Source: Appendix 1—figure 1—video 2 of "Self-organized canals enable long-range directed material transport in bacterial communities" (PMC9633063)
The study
The authors grow P. aeruginosa PA14 colonies on soft nutrient agar plates (M9DCAA medium), film cells and fluid inside them, and test what role motility and the secreted biosurfactant rhamnolipids play in movement of material through the colony.

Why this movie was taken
It is part of the basic description of open channels (fluid-filled, with a free upper surface) seen in these colonies, and shows the area near the tip of one channel, close to the colony edge. The strain is PA14 flgK::Tn5 ("piliated"): it has no flagellar motility but keeps type IV pili. It is a single-panel, grey-scale phase-contrast microscopy movie; there is no fluorescent marker, and the grey texture comes from the cells. The movie is described as real-time, but no clock is printed and the frame interval is not stated; many frames in the file are duplicates. Scale bar 100 µm.

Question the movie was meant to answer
How do cells move in and around the end of the channel, and what does the colony edge do meanwhile?

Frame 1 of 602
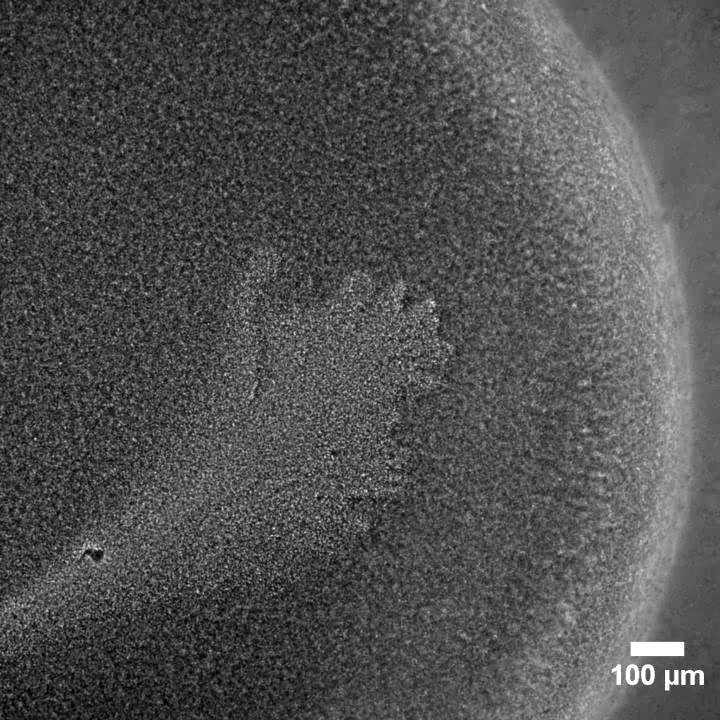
This P. aeruginosa colony is a dense, wet population of rod-shaped cells spreading over soft agar, and an open channel carries fluid through it toward the margin. Without a functional flagellum (flgK::Tn5), these cells cannot swim. Their type IV pili can still extend, attach and retract, but in other work such twitching moves cells only about a micrometre per second or less, so faster, coordinated streaming would point to bulk fluid carrying the cells. A likely driver is rhamnolipid, the secreted surfactant that lowers surface tension: uneven amounts along the channel's free surface could pull fluid toward regions of higher tension. The movie tests how cells travel through and around the channel's end, and whether the edge advances meanwhile.

At this moment the channel is already established. It runs out from the colony interior as a narrow, more brightly grained track, then fans out to several hundred micrometres and ends in a ragged, lobed front roughly 450 µm short of the edge. The lobes suggest that channel fluid meets the packed population unevenly, perhaps eroding it or spreading over it. Beyond the tip, cells fill the zone up to a smooth, rounded margin bordering bare agar. One still frame cannot show flow, its direction or edge growth.

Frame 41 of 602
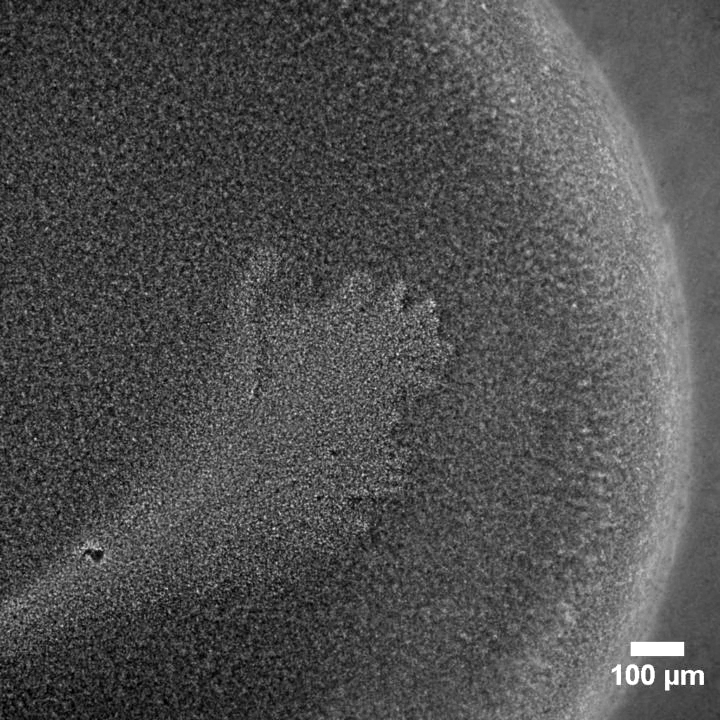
The channel carries its cell suspension outward, from the colony interior toward the tip, while its own shape holds. The moving grain in the stem drifts along the channel axis, spreads apart in the fan and continues into the lobes, and a separate stream runs up the side arm. Typical grain in the stem moves about 0.5 µm per frame of the file, most of it between 0.2 and 1.6 µm, and roughly half as fast on its way to the lobes. If playback is real-time at an ordinary 10–30 frames per second, that is about 5–14 µm per second in the stem, far beyond twitching (bound pili retract at about 0.7 µm per second [PMC5385500]). Bulk fluid is therefore the likely carrier. Part of the grain inside the channel stays fixed, so the suspension probably slides over a bed of settled cells.

The lobed front, the cleft on the fan's inner side and the dark spot in the stem all stay put, so the erosion or spreading I suggested earlier is not visible on this timescale. The packed cells outside the channel show no net drift and the margin does not measurably advance, so transport in the channel is not matched by edge movement here.

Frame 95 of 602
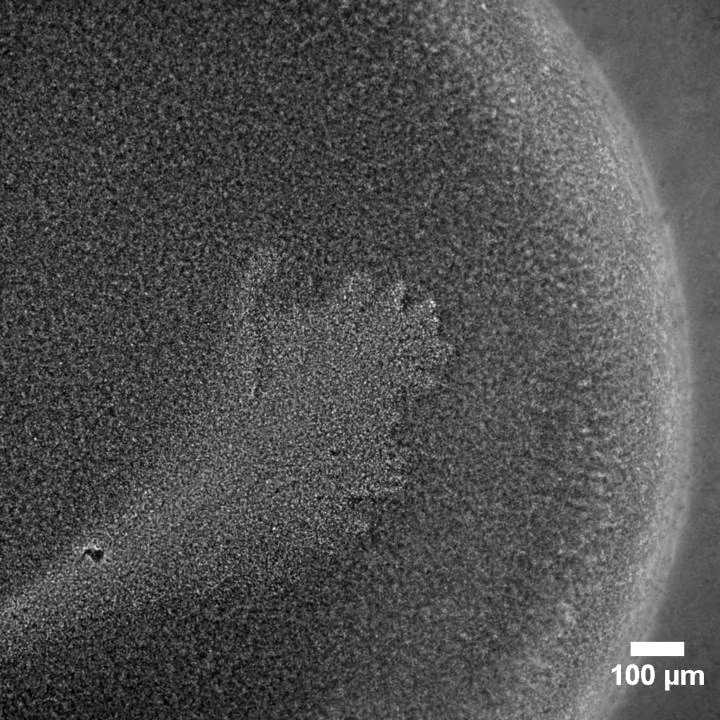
The channel continues to act as a fixed conduit, with cells streaming outward fastest along the stem and slowing as they spread. The grain is replaced most quickly along the stem's axis, less quickly in the fan base and slowest near the lobes, where cells look crisp; the smoother, faintly streaked midline probably reflects motion during each exposure. This fits fluid slowing as the stem widens into the fan, since the same flow is spread over a broader section. At any one place the speeds differ several-fold, as expected if cells near the free surface outrun those near the agar, although depth is not resolved here.

The dark body in the stem stays in place while grain moves past it on both sides, so it is probably anchored to the agar or to packed cells rather than suspended. The lobes and cleft also hold their positions, suggesting that the surrounding population, perhaps bound by matrix, resists any shear from the flow. The colony edge does not measurably advance.

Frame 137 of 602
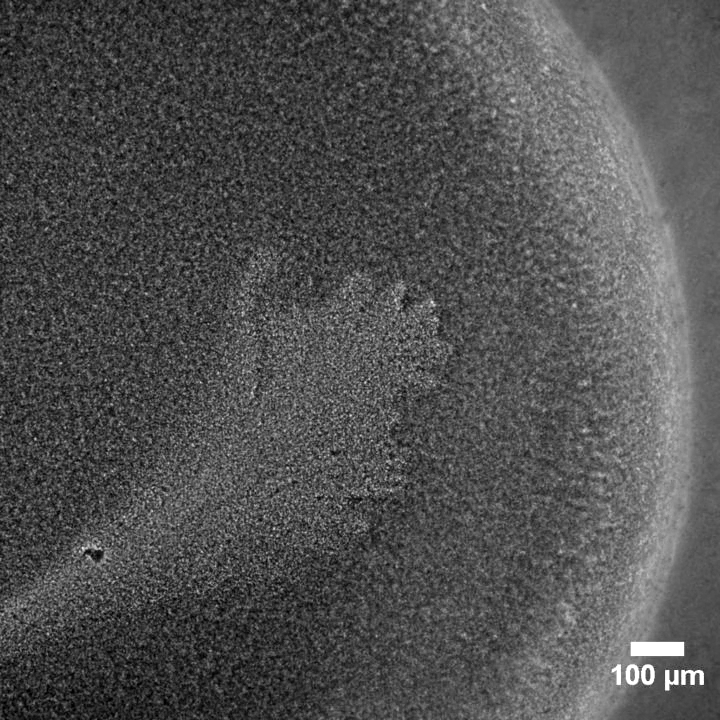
The channel is in a steady state: its cell suspension keeps streaming outward at about the same rate while its boundaries hold. In the fan the stream spreads like the fingers of a hand, with grain heading along each lobe, along the outer flank and up the side arm. No inward stream appears anywhere in the channel, so a return flow is not visible at the depths that give contrast here. The anchored body, the cleft and the lobes all keep their places.

At the lobe ends, grain keeps moving outward until it meets packed cells and is lost from view, and beyond that line there is no net drift. The coarse, ripple-like texture nearer the margin also persists. What the flow delivers must go somewhere without visibly extending the tip: fluid may seep on through or over the packed layer while cells settle among it, or the rim may thicken too slowly to see. Pili-driven rearrangement could also be too slow to show here. The colony edge again does not measurably advance.

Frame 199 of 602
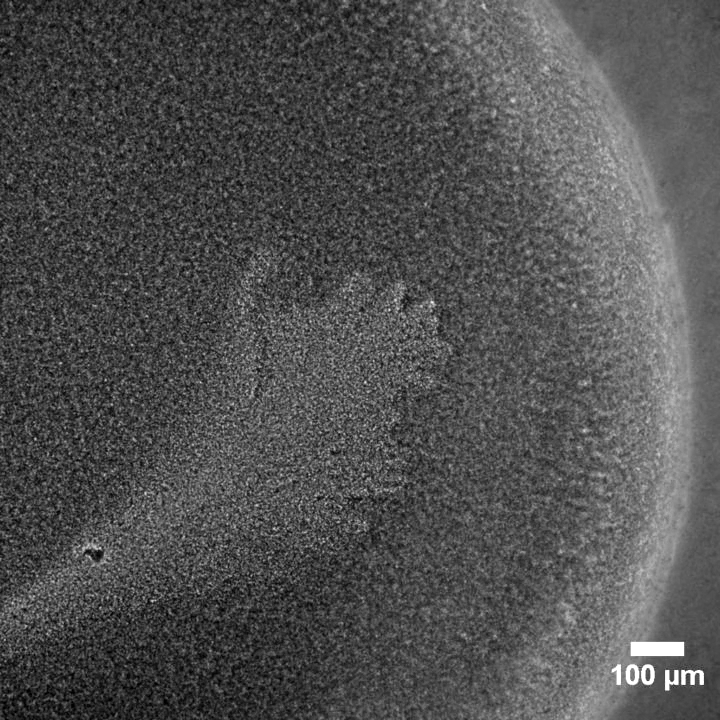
The channel remains in its steady state: cells keep streaming outward through the stem, fan and lobes, while the lobe outlines, the anchored body and the colony margin stay put. With the conduit this stable, the transport does not require the tip to push forward, and the packed cells around it appear to resist erosion on this timescale.

The cleft on the fan's inner side keeps its length and depth. It is a nearly motionless strip between two moving populations: the stream that climbs the side arm and the broader one that fans toward the lobes. It therefore marks where the flow divides, and is probably a ridge of packed or matrix-bound cells that the stream has not carried away. Pilus attachment may help hold such a ridge, but nothing here tests this.

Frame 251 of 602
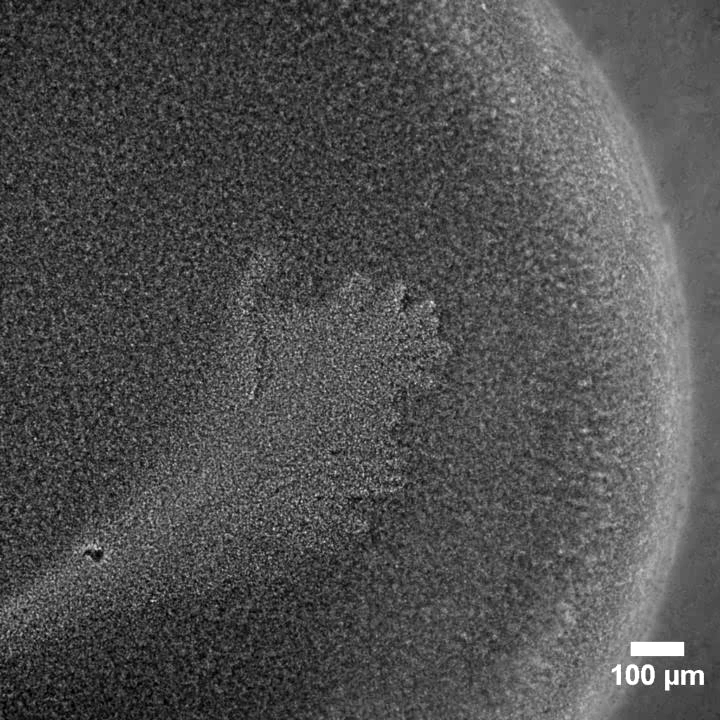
The channel continues to carry its cell suspension outward without remodelling its tip. Grain in the stem streams past the fixed dark body into the fan, while the lobes keep their outline and the colony margin does not measurably advance.

The cleft on the fan's inner side keeps its length and place beside moving cells, which supports a fixed ridge dividing the side-arm stream from the main one. The two streams leave the fan base at an angle to each other, and both slow as they move away from the stem, so the division probably spreads one supply of cells over a wider stretch of the colony. Carriage by fluid remains the likeliest explanation, although a surfactant drive cannot be established from these frames.

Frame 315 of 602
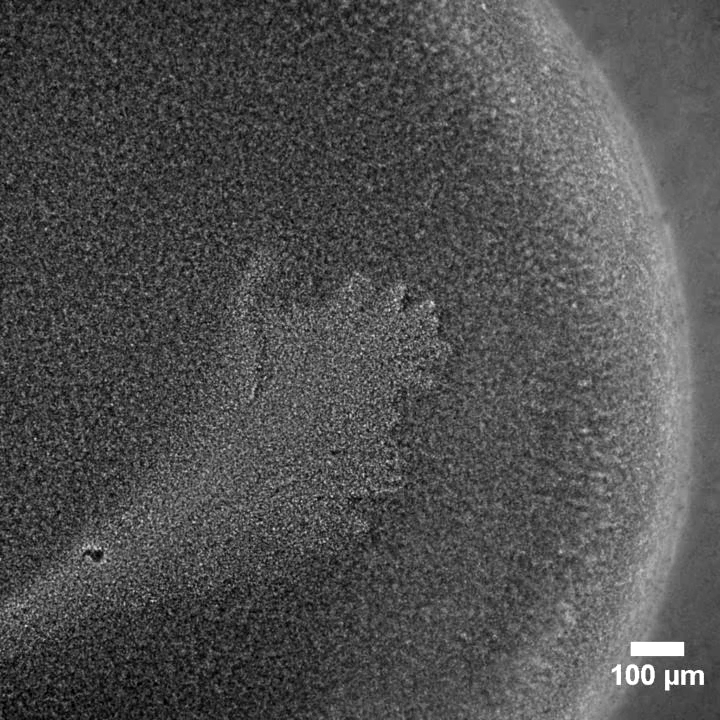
The channel stays in its steady state: cells stream outward through the stem and fan, while the lobed tip, cleft, anchored body and colony margin hold their places. The smoother midline band also persists, consistent with fastest transport there.

On the fan's outer flank, faint streaks run roughly in line with the stem and bend toward the ragged boundary. They are standing features: thin strips of slow or motionless grain that have kept their places since early in the movie, with cells streaming outward in lanes between them. Each lane leads into one of the lobes on this side, so the ragged boundary is the outline of several finger-like streams. The strips are probably packed cells left between the lanes, perhaps ridges the flow has not eroded.

A shift of a micrometre or two in the margin texture should be detectable, but slower pilus-driven creep could be missed. Directed, rapid movement without tip growth favours carriage by fluid.

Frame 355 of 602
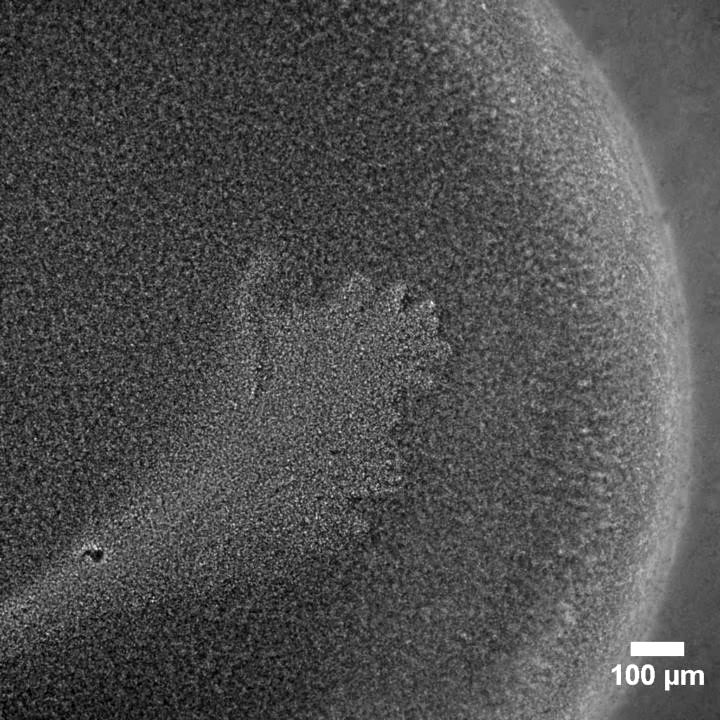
The channel remains in its steady state, with outward streaming through the stem, fan, lobes and side arm and no visible remodelling of the tip or advance of the colony edge. The smoother midline band persists, and the cleft and lobes keep their outlines.

The streaks on the fan's outer flank keep their places and contrast while cells move outward between them. That supports fixed strips dividing the lanes rather than passing alignments within the suspension.

The fan shows no obvious crowding or thinning of cells although it is continually supplied from the stem. The supply is therefore probably close to balanced by loss at the lobe ends or by spreading, although phase contrast would miss small changes in density or layer thickness. The drive for the flow is not reported here.

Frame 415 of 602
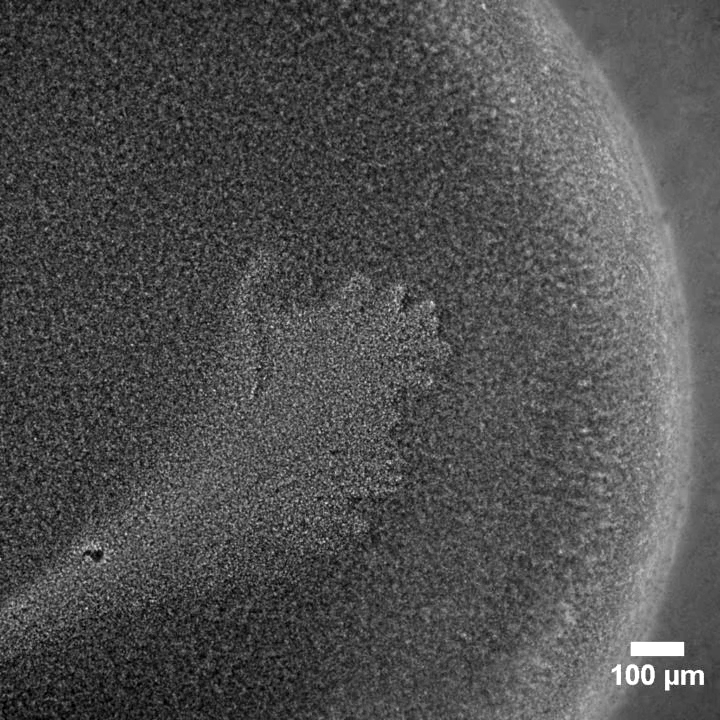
The channel stays in its steady state: cells keep streaming outward from the stem into the fan, while the lobed tip, cleft, anchored body and colony edge show no measurable displacement. The smoother midline band runs from the stem into the fan throughout, and the crisp grain near the lobes also persists. The grain is replaced as quickly here as at the start, so this is a sustained stream that slows as it spreads toward the tip, rather than occasional bursts.

The cleft is neither opening nor closing. The fan still shows no obvious crowding or thinning, which continues to favour a near balance between cells arriving and cells leaving or spreading. Where the cells go after reaching the lobe ends is not visible, and surfactant drive and any slow pilus contribution remain untested.

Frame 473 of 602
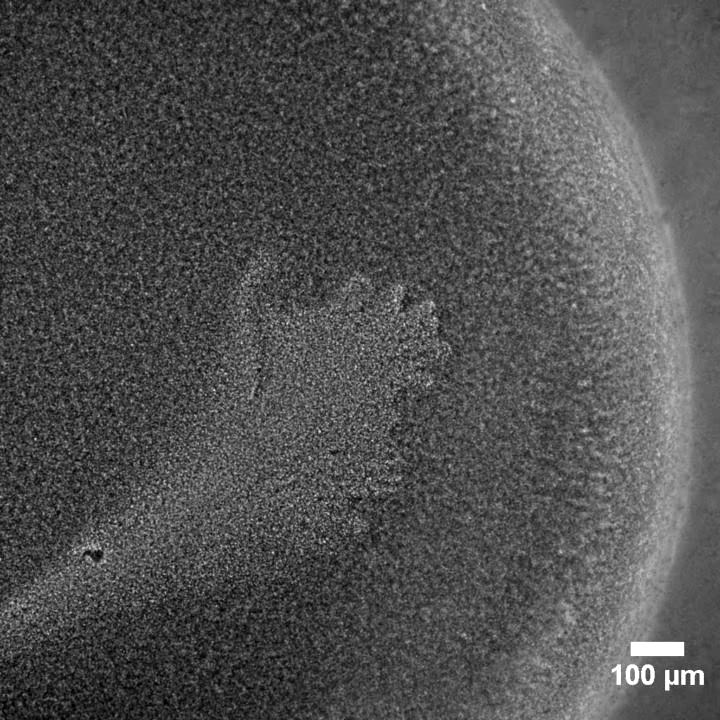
The channel remains in its steady state: cells stream outward through the stem and fan at an unchanged rate, while the lobed tip, cleft and colony edge show no measurable displacement. The streaks on the fan's outer flank neither lengthen nor shift, as expected of fixed strips between the moving lanes.

The anchored body, a few tens of micrometres across, has neither moved nor gathered a visibly growing pile of cells, so the suspension slips around it without much sticking. Cells pass on both sides and moving grain fills the channel again close behind its tip-facing end, with no long wake. That is how viscous fluid behaves at such small scales, where it closes smoothly behind an obstacle instead of shedding eddies.

Passive carriage by fluid remains likeliest, with rhamnolipid's role untested.

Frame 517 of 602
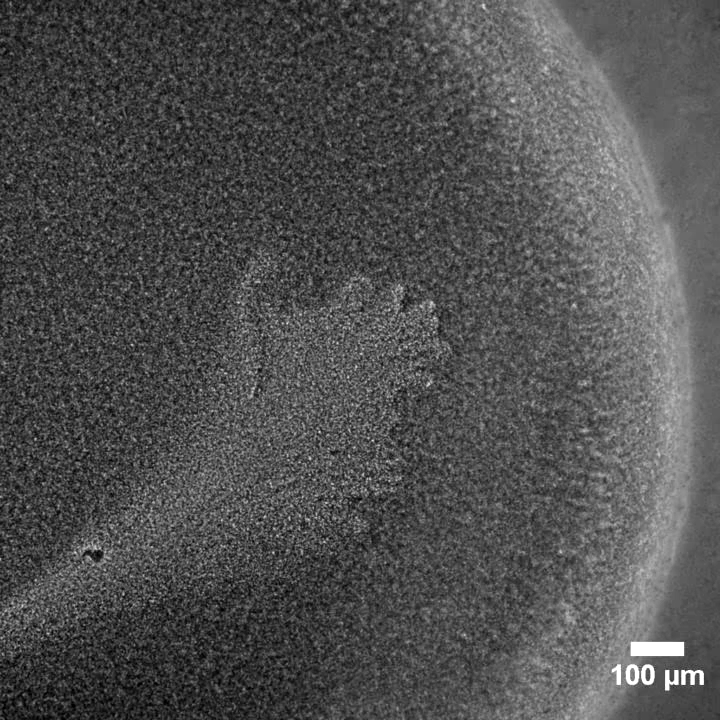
The channel remains in its steady state: cells stream outward through the stem and fan again, while the lobes, cleft, anchored body and colony edge show no measurable displacement. The cleft and the anchored body keep their shape, so neither is being visibly eroded.

One alternative I had not weighed is Brownian jostling, which would also reshuffle non-flagellated cells suspended in fluid. Jostling has no preferred direction, whereas the grain here shifts consistently outward along the stem and diverges into the fan, flank lanes and side arm, so it can only add to the flow. Packed cells outside the channel show what grain looks like without streaming: it flickers slightly in place with no net drift. Swimming is ruled out by the flgK mutation. Any rhamnolipid drive and slow pilus-driven movement remain unresolved.

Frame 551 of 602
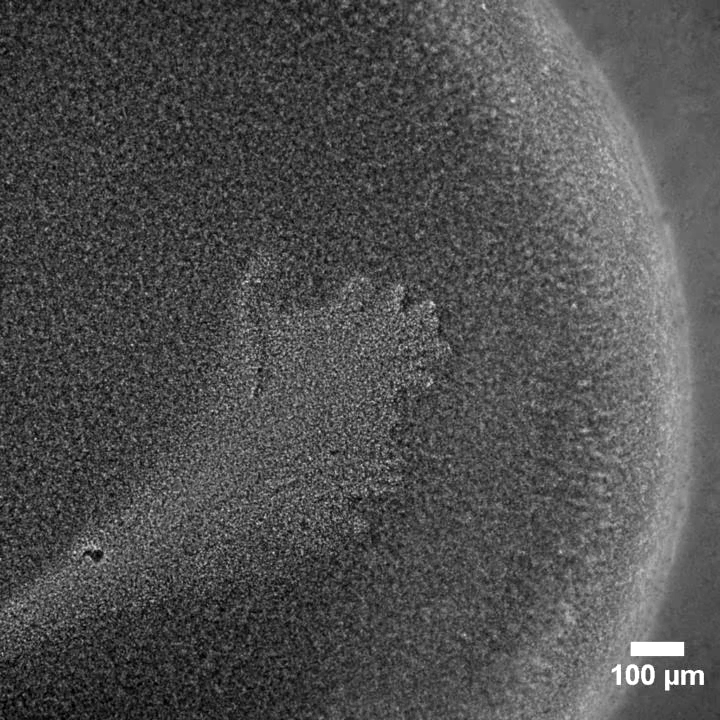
The channel stays in its steady state: cells keep streaming outward through the stem, along the smoother midline band and into the fan, while the lobed tip, cleft, anchored body and colony edge show no measurable displacement. The fixed strips on the fan's outer flank still separate lanes of moving cells.

*P. aeruginosa* typically needs tens of minutes or longer to double in media like this, so if playback is real-time, growth adds almost no biomass here. The movement must then be of cells already present, most likely carried by fluid. The edge need not be this still for that reason alone: in a companion movie of the same strain, a colony edge with a similar fan-shaped canal end close behind it advanced at about 0.7 µm per second. A margin moving that fast would probably have shown a visible shift by now, so this edge is probably paused or spreading far more slowly, perhaps because the tip still lies several hundred micrometres behind it. Rhamnolipid's role remains untested here.

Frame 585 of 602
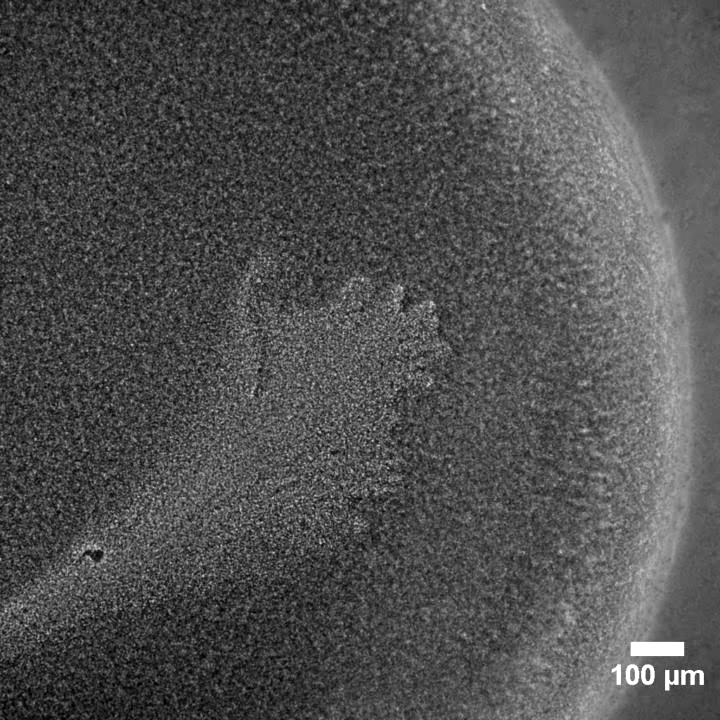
The channel stays in its steady state to nearly the end of the movie: cells still stream outward through the stem and fan, while the lobed tip, anchored body, cleft and colony edge show no measurable displacement.

Across the movie, non-flagellated cells are most probably carried by fluid through a channel whose end neither advances nor retreats. Type IV pili may help hold the surrounding cells to each other or to the agar, as they can in other settings, but matrix could do the same and nothing here separates them. Pili are not needed for such streaming in general: a companion movie of a strain lacking both flagella and pili also shows cells moving along its channels in sustained streams. The steady state now covers flow as well as shape, because the grain in the stem and fan base has been replaced at nearly the same rate from start to end. Where the cells settle beyond the lobe ends and what drives the flow remain unresolved.

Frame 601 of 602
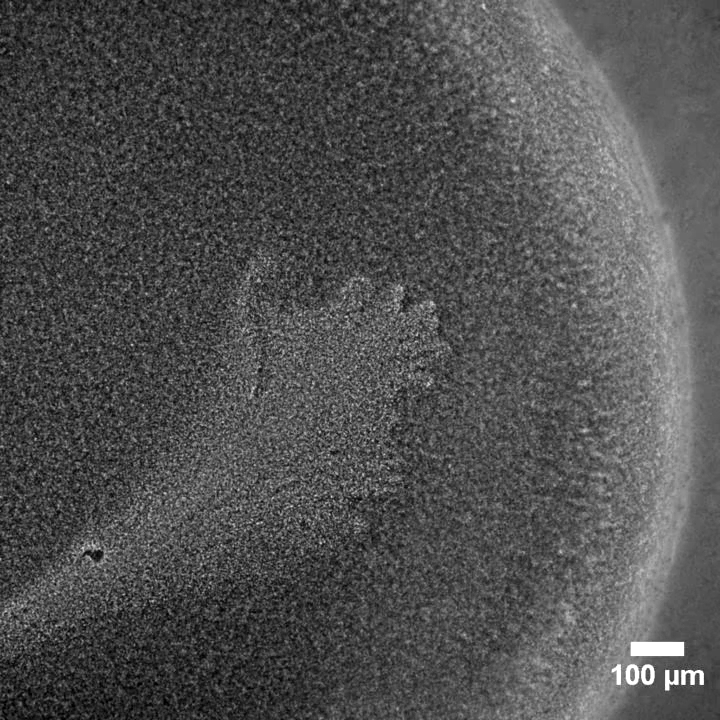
The channel ends the movie as it began: its cell suspension keeps moving through the stem and fan, while the lobed tip, cleft, anchored body and colony edge show no measurable displacement. This last interval is short, but grain in the fan and along the flank still shifts outward, and the smoother midline band and the fixed flank strips persist.

For the movie's question, cells run outward along the stem, slow as they spread into the fan, and follow separate lanes into the lobes and side arm, while the packed cells beyond and the colony margin hold still on this timescale. Because these cells cannot swim, and twitching would be too slow for this movement in seconds of real-time playback, carriage by fluid is the likeliest explanation, though it is an inference. Comparing a rhamnolipid-deficient mutant would test whether surfactant drives the flow, and following labelled cells in depth would show where they go at the lobe ends.

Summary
This PA14 flgK::Tn5 colony is a dense, wet population of cells that cannot swim but keep type IV pili. An open channel runs from the interior as a narrow stem, widens into a fan and ends in a ragged, lobed front roughly 450 µm from the margin (frame 1). Throughout the movie cells stream outward: along the stem, apart into the fan, and then in separate lanes into the lobes and up a side arm. Typical grain in the stem moves about 0.5 µm per file frame (mostly 0.2–1.6) and slows to about 0.3 µm on the way to the lobes; the rate of grain replacement stays steady from start to end. The lobed outline, cleft, dark body and colony margin do not measurably move. Fluid carriage is the likeliest explanation: real-time playback at 10–30 frames per second would put stem speeds near 5–14 µm per second, against pilus retraction of about 0.7 µm per second [PMC5385500], and jostling has no direction. Rhamnolipid-driven surface flow is a plausible drive but was not tested here. No clock is printed, so absolute speeds are conditional.

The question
The movie answers the question largely. Cells in the channel move outward toward the tip, fastest along the stem, and diverge in the fan; no inward return stream is visible. They keep moving until the lobe ends, where the grain meets packed cells that show no net drift. The colony edge stays still: its texture shifts by well under a micrometre between frames 1 and 601. In a companion movie of the same strain an edge with a similar fan close behind it advanced about 0.7 µm per second, so this edge is probably paused or much slower. Single cells are barely resolved, so the speeds describe moving grain, and where cells and fluid go beyond the lobes is unknown. Neither surfactant nor pili was tested here. In companion movies, a strain without pili also shows sustained streams along its channels, and a canal retracted over about half an hour after surfactant was placed ahead of it, which supports but does not prove a surface-tension drive here.

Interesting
First, the fan is divided into finger-like streams by thin strips that stay nearly motionless, on the outer flank and at the cleft, from early in the movie to the end. They could be ridges of packed cells that the flow has not eroded, held by matrix or pili. I am confident they persist and separate moving lanes, but not of the cause. Longer time-lapse, with matrix and pilus mutants, would test this.

Second, much of the grain inside the channel is itself fixed, and the dark body in the stem stays put while cells pass on both sides. The suspension probably slides over a bed of settled cells, with faster cells nearer the free surface; that would also explain the several-fold spread of speeds at one place. The fixed grain and body are clear, the layering is inferred, and the body could be debris. Tracer beads and focal stacks would test it.

Third, packed cells near the margin keep a coarse, ripple-like texture (frames 1 to 601). It might reflect aligned cell groups, or buckling of the cell layer or surface under growth or wetting forces. I am fairly sure it persists, but thickness-related optics could produce it. Confocal imaging of labelled cells plus surface profiling would distinguish these.

